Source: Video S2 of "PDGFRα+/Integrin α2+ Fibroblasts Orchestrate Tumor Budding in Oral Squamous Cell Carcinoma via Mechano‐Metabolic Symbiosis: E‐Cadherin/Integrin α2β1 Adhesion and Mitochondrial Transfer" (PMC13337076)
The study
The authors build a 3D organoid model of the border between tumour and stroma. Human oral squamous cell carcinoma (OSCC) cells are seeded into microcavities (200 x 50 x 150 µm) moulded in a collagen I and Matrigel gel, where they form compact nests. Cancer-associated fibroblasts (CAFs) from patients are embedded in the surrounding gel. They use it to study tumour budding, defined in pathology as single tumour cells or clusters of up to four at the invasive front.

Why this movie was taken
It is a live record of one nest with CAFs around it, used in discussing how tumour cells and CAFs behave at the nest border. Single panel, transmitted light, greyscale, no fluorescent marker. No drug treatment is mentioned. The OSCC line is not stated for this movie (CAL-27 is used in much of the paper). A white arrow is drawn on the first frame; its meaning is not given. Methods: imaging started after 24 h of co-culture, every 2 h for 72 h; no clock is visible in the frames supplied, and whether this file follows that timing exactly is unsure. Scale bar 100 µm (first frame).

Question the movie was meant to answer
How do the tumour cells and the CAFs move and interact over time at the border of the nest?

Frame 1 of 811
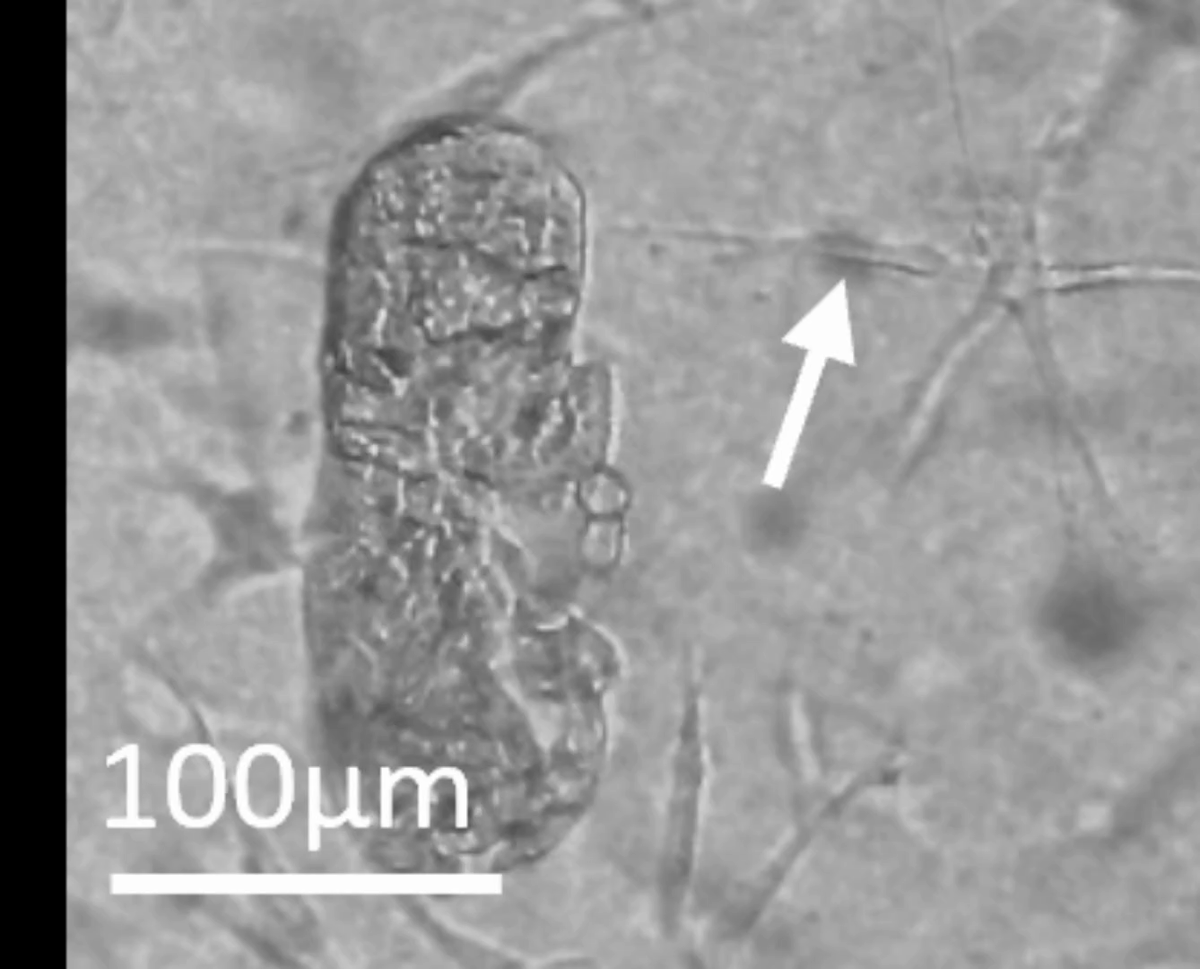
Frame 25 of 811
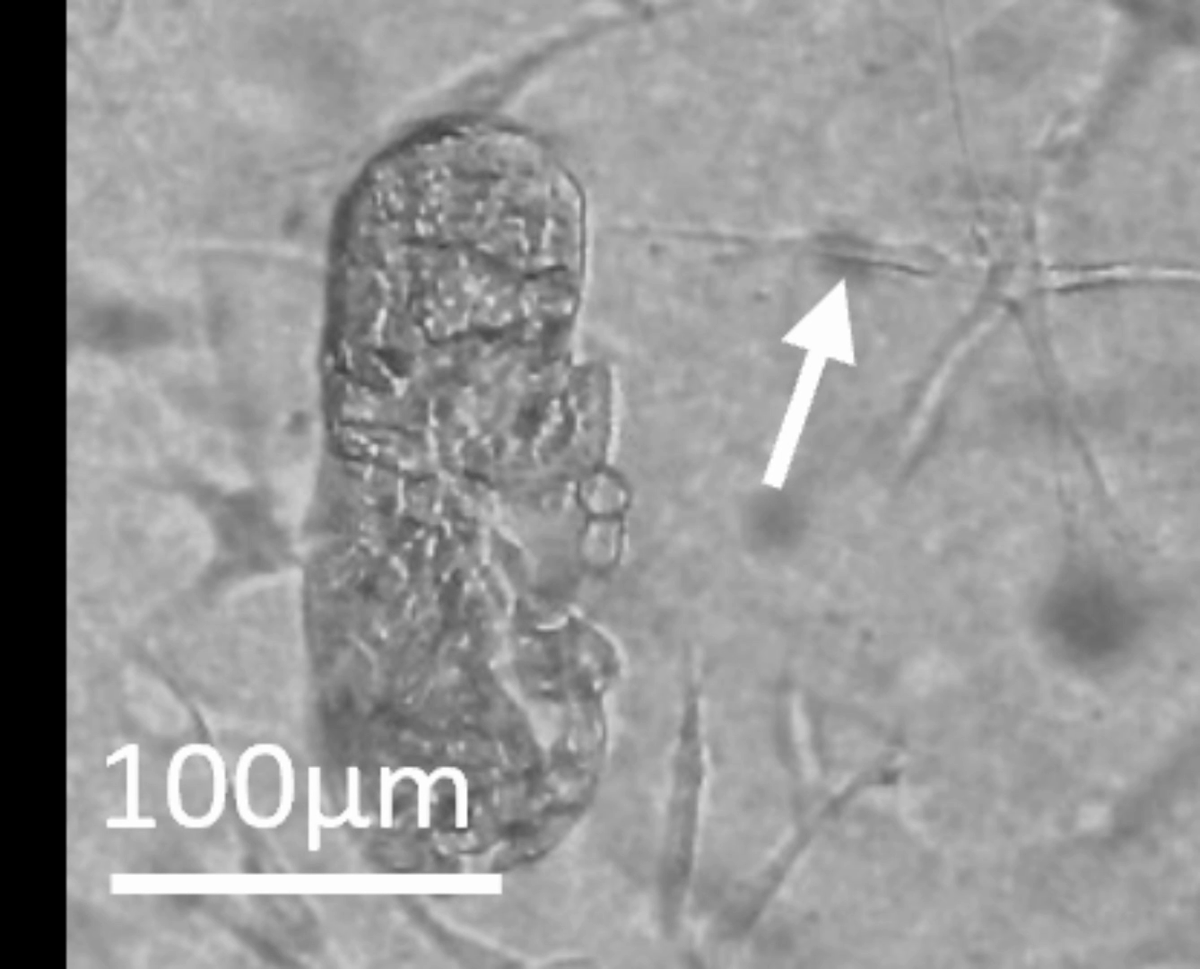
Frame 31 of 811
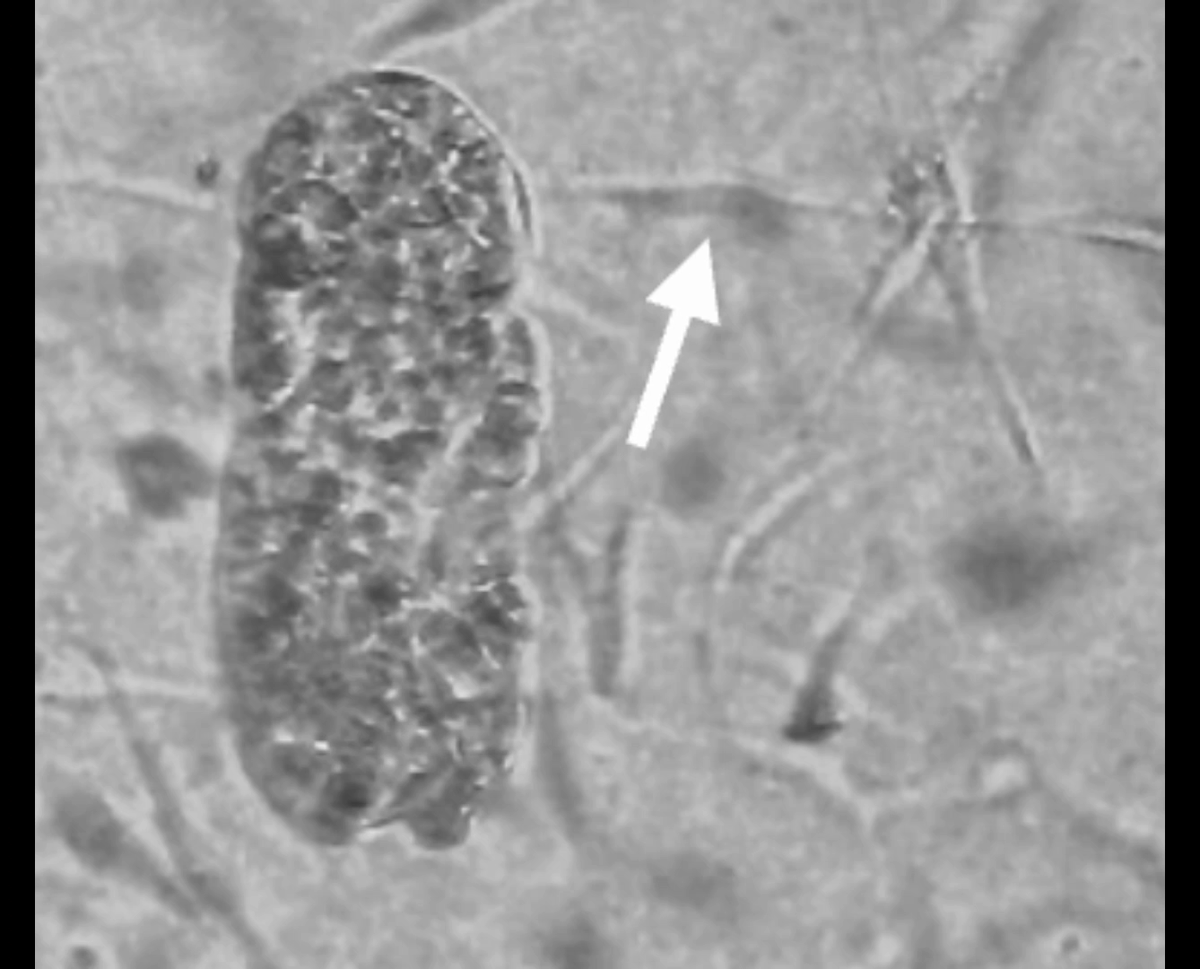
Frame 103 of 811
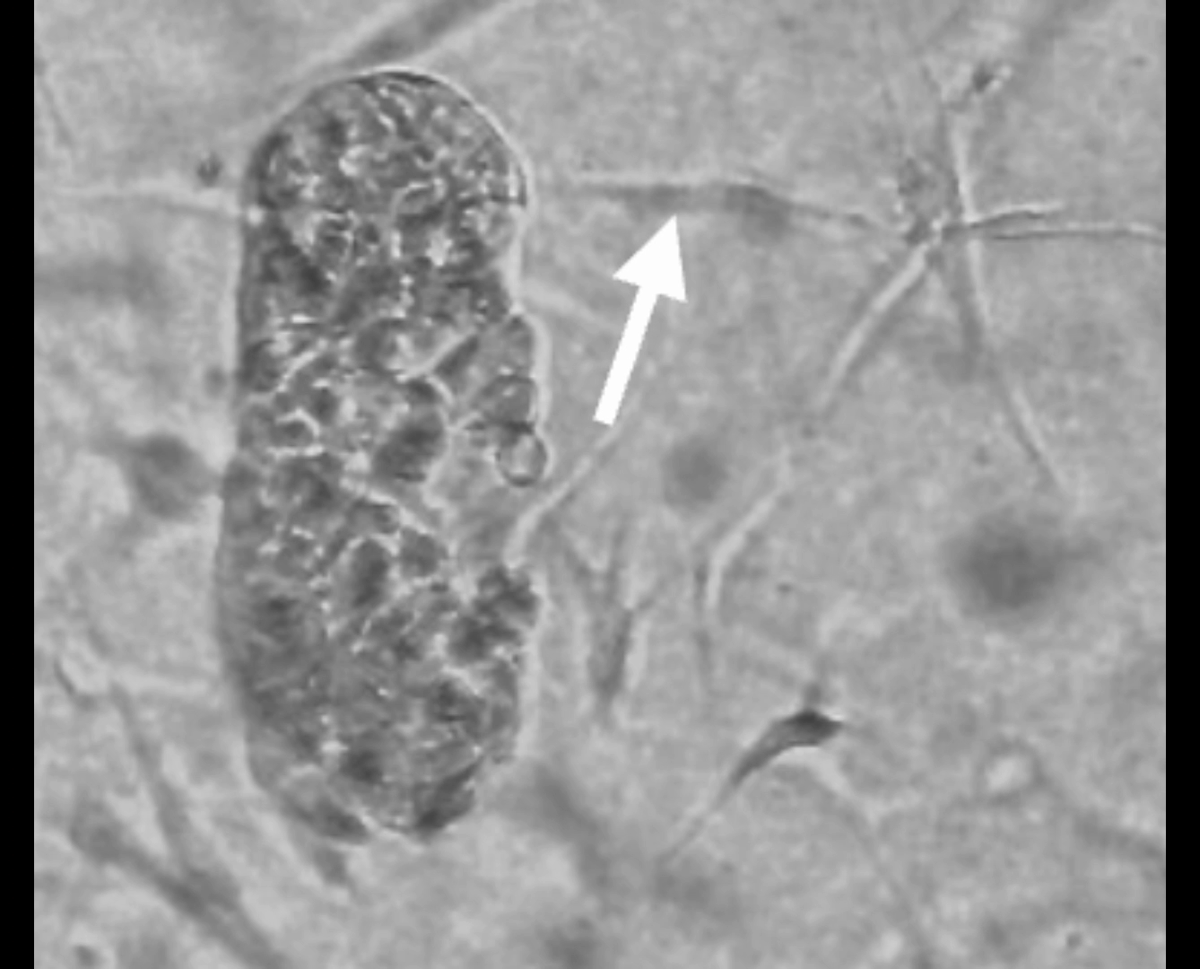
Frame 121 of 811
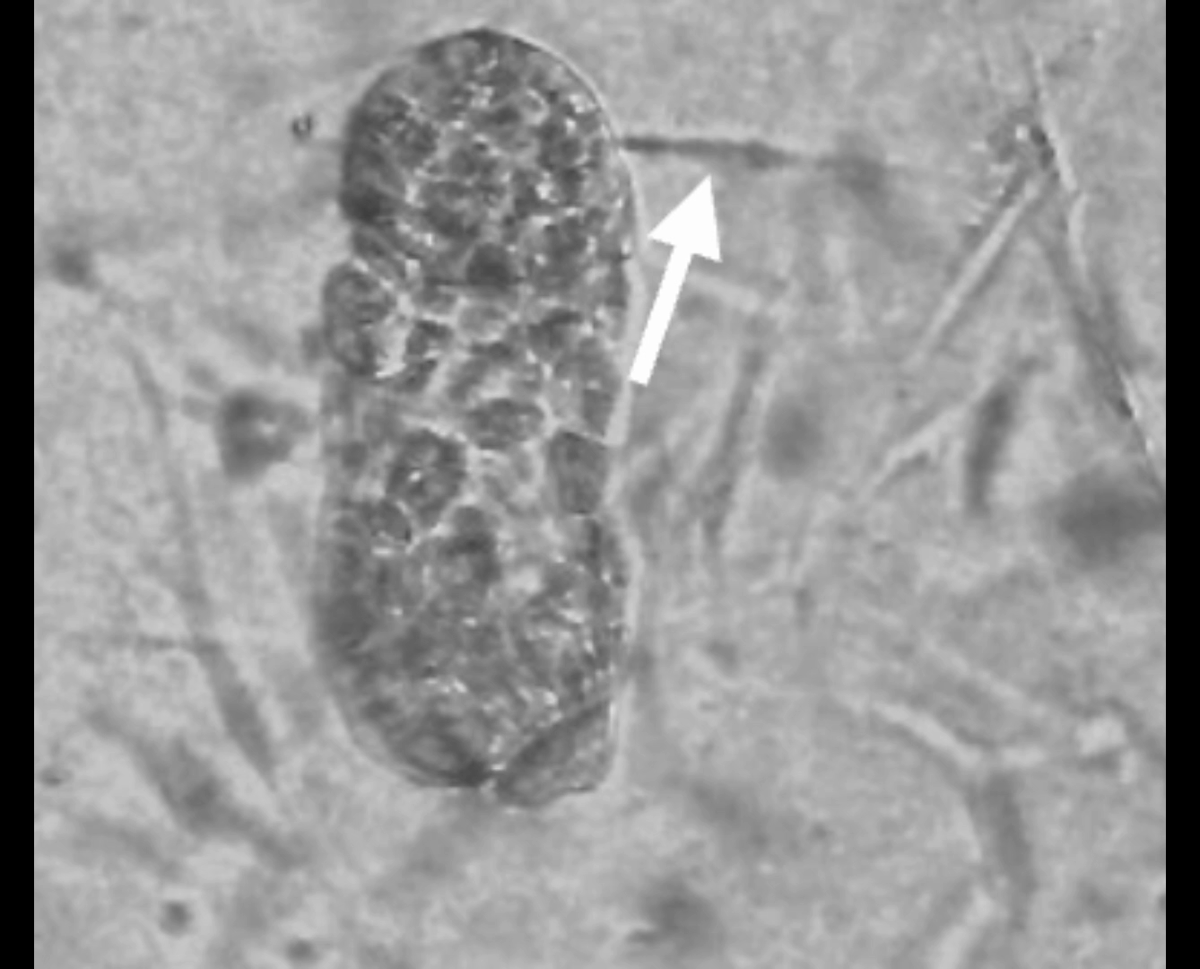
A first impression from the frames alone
The outgrowth and its final angled arm both reuse lines that CAFs occupied in the first frames. Seen: in frame 1 a CAF process lies between the nest shoulder and the branched CAF. One line continues past that CAF to the edge of view and another leaves it obliquely. From 541 to 691 the thick strand fills the first course. At 571 to 626 a thin line continues along the same straight extension. At 781 the pale angled arm runs roughly along the old oblique line. Inference: the stroma may keep a track (aligned collagen, a protease-cut channel or a persistent CAF process) through most of the movie, and that track may set where the outgrowth goes, stops and turns. Known from other co-cultures: fibroblasts can open or align collagen tracks that carcinoma cells follow. The unusual possibility here is a track that is reused long after it first appears.

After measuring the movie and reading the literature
Tumour strand follows a fibroblast's still-occupied path
In one filmed nest a strand of tumour cells grows along a line where a thin fibroblast-like cell had lain from the first image, but that line was never seen empty beforehand and the strand's final bend does not follow the line seen at the start.

First, what cannot be tested: these are unstained images of one focal plane, so neither the fibroblast's identity nor any track in the gel can be shown, and the source figure of CAF trajectories (Fig 1F) was not supplied.

Of three lines said to be reused in this nest, one holds. After drift correction, the course from nest shoulder to branched fibroblast beats random stromal lines at 15 of 15 time points from frame 1 to 421 (p <=0.03), though not at 451-541 (p 0.05-0.15). These are repeats of one structure, and the line was chosen in hindsight. Straightened views show a thin body or process there at every time point to 481; by 541-601 a strand about 20 µm wide grows round the same axis.

The course was therefore never seen empty, so it shows no remembered track. The authors' arrow goes in to the nest by 121-301, out again from 511, past the tip at 571-691, and is gone by 721. This fits a fibroblast that arrives, touches, leads and leaves, as the authors describe for Videos S1 and S2. That it is the same cell, and that it pulls, is inferred.

The other two lines are weak or wrong. The straight extension is clear at 1-91, lost at 121-511, and returns by eye at 571-751 about 4-5 µm away, but only frame 631 passes p <=0.03; a stage jump and focus change could explain the gap. The angled arm lies at 133 degrees against 122-124 early on, and matches instead a spindle-shaped cell seen at 361-481.

Video S1, the one other movie, repeats the corridor for 1 of its 2 outgrowths. The strand lies 3.8-9.9 µm, on median, to one side of the inbound positions; late registration there is unconfirmed and no random-direction test was run. At least four other fibroblast-like contacts gave no outgrowth over the time seen, two in S1 and two in S2. They were noticed by eye, not counted systematically. A line touching a nest is thus not enough.

Cancer cells following fibroblasts or their processes is known (PMC4782997; PMC6342997). What is left is a small geometric point in two nests: the lead cell goes out roughly the way it came in. Labelled fibroblasts with collagen imaging, and removal of the cell once its path has formed, would decide between occupancy and a matrix track.

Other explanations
1. Persistent matrix track reused after being empty. For: the extension reappears after an apparent gap; MMP14 and MMP1 are stained in this model (legend). Against: the main course was never seen empty; the extension's gap coincides with a focus and stage change; collagen is not imaged. Aligned collagen beneath the occupied line cannot be excluded. About 0.12 as main cause.
2. Tumour cells crawl on a standing fibroblast process (as in PMC6342997). For: a process is present right up to the strand. Against: the arrow moves out with the tip, but that is an annotation. Not separable here from leading; about 0.3, overlapping with the best explanation.
3. Chance overlap in a CAF-rich gel. For: hindsight choice of line; many lines; contacts without outgrowth: S2 lower line at about 481-571 and left-hand process (checks region not covering it; seen in a check and the supplied sheets), S1 process joined to the nest at 1-61 and right-hand process at 361-601. Against: 15 of 15 early time points on the course. About 0.15 for the course, about 0.6 for the arm.
4. Registration or focus artefact. Would not create the main course; could explain the extension's gap and the 4-10 µm offsets in both movies.

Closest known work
Nearest opened: PMC13337076 (source): same movies, CAF in, contact, out with tumour cells, detachment; left over is only the comparison of inbound and outbound lines.
PMC6342997 (opened): time-lapse of carcinoma cells moving on fibroblast protrusions in collagen, 'as if trains run on a railroad track', via integrin alpha5beta1 and fibronectin; it uses mixed spheroids and follows cancer cells on fibroblast strings, not a strand growing from a moulded nest. It cites Gaggioli (tracks) and Labernadie (E-/N-cadherin pulling), not opened.
PMC4782997 (opened; shares author T. Liu): CAFs at the front and salivary carcinoma cells following their track, MMP inhibition tested; fixed end point, no path reuse in passages read.
PMC8375131 and PMC10805323: abstracts only.
What is left as new: a small geometric detail, the outward route lying on or within about 10 µm of the inward one, in two nests.

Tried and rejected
Rejected: that strand and arm both retrace frame-1 lines (angles). Also against my reading: course p 0.05-0.15 at 451-541 although a line is seen by eye, so the test misses a visible, displaced case; early oblique lines give p from 0.00 to 0.71 between frames 1 and 91 although visible; at 511-541 a dark lower-left line is at 123-124 degrees, close to the early angle but 45-50 px (about 12 µm) away at x=930. S1 bead check: score 0.72-0.95 to frame 211 (one of three beads jumps 19 px), decaying to 0.48-0.70 by 601 with inconsistent shifts, so the S1 overlap is approximate. Checks printed nothing and were redone as 11 and 17. Not run: random-direction null for S1, systematic count of all CAF contacts.

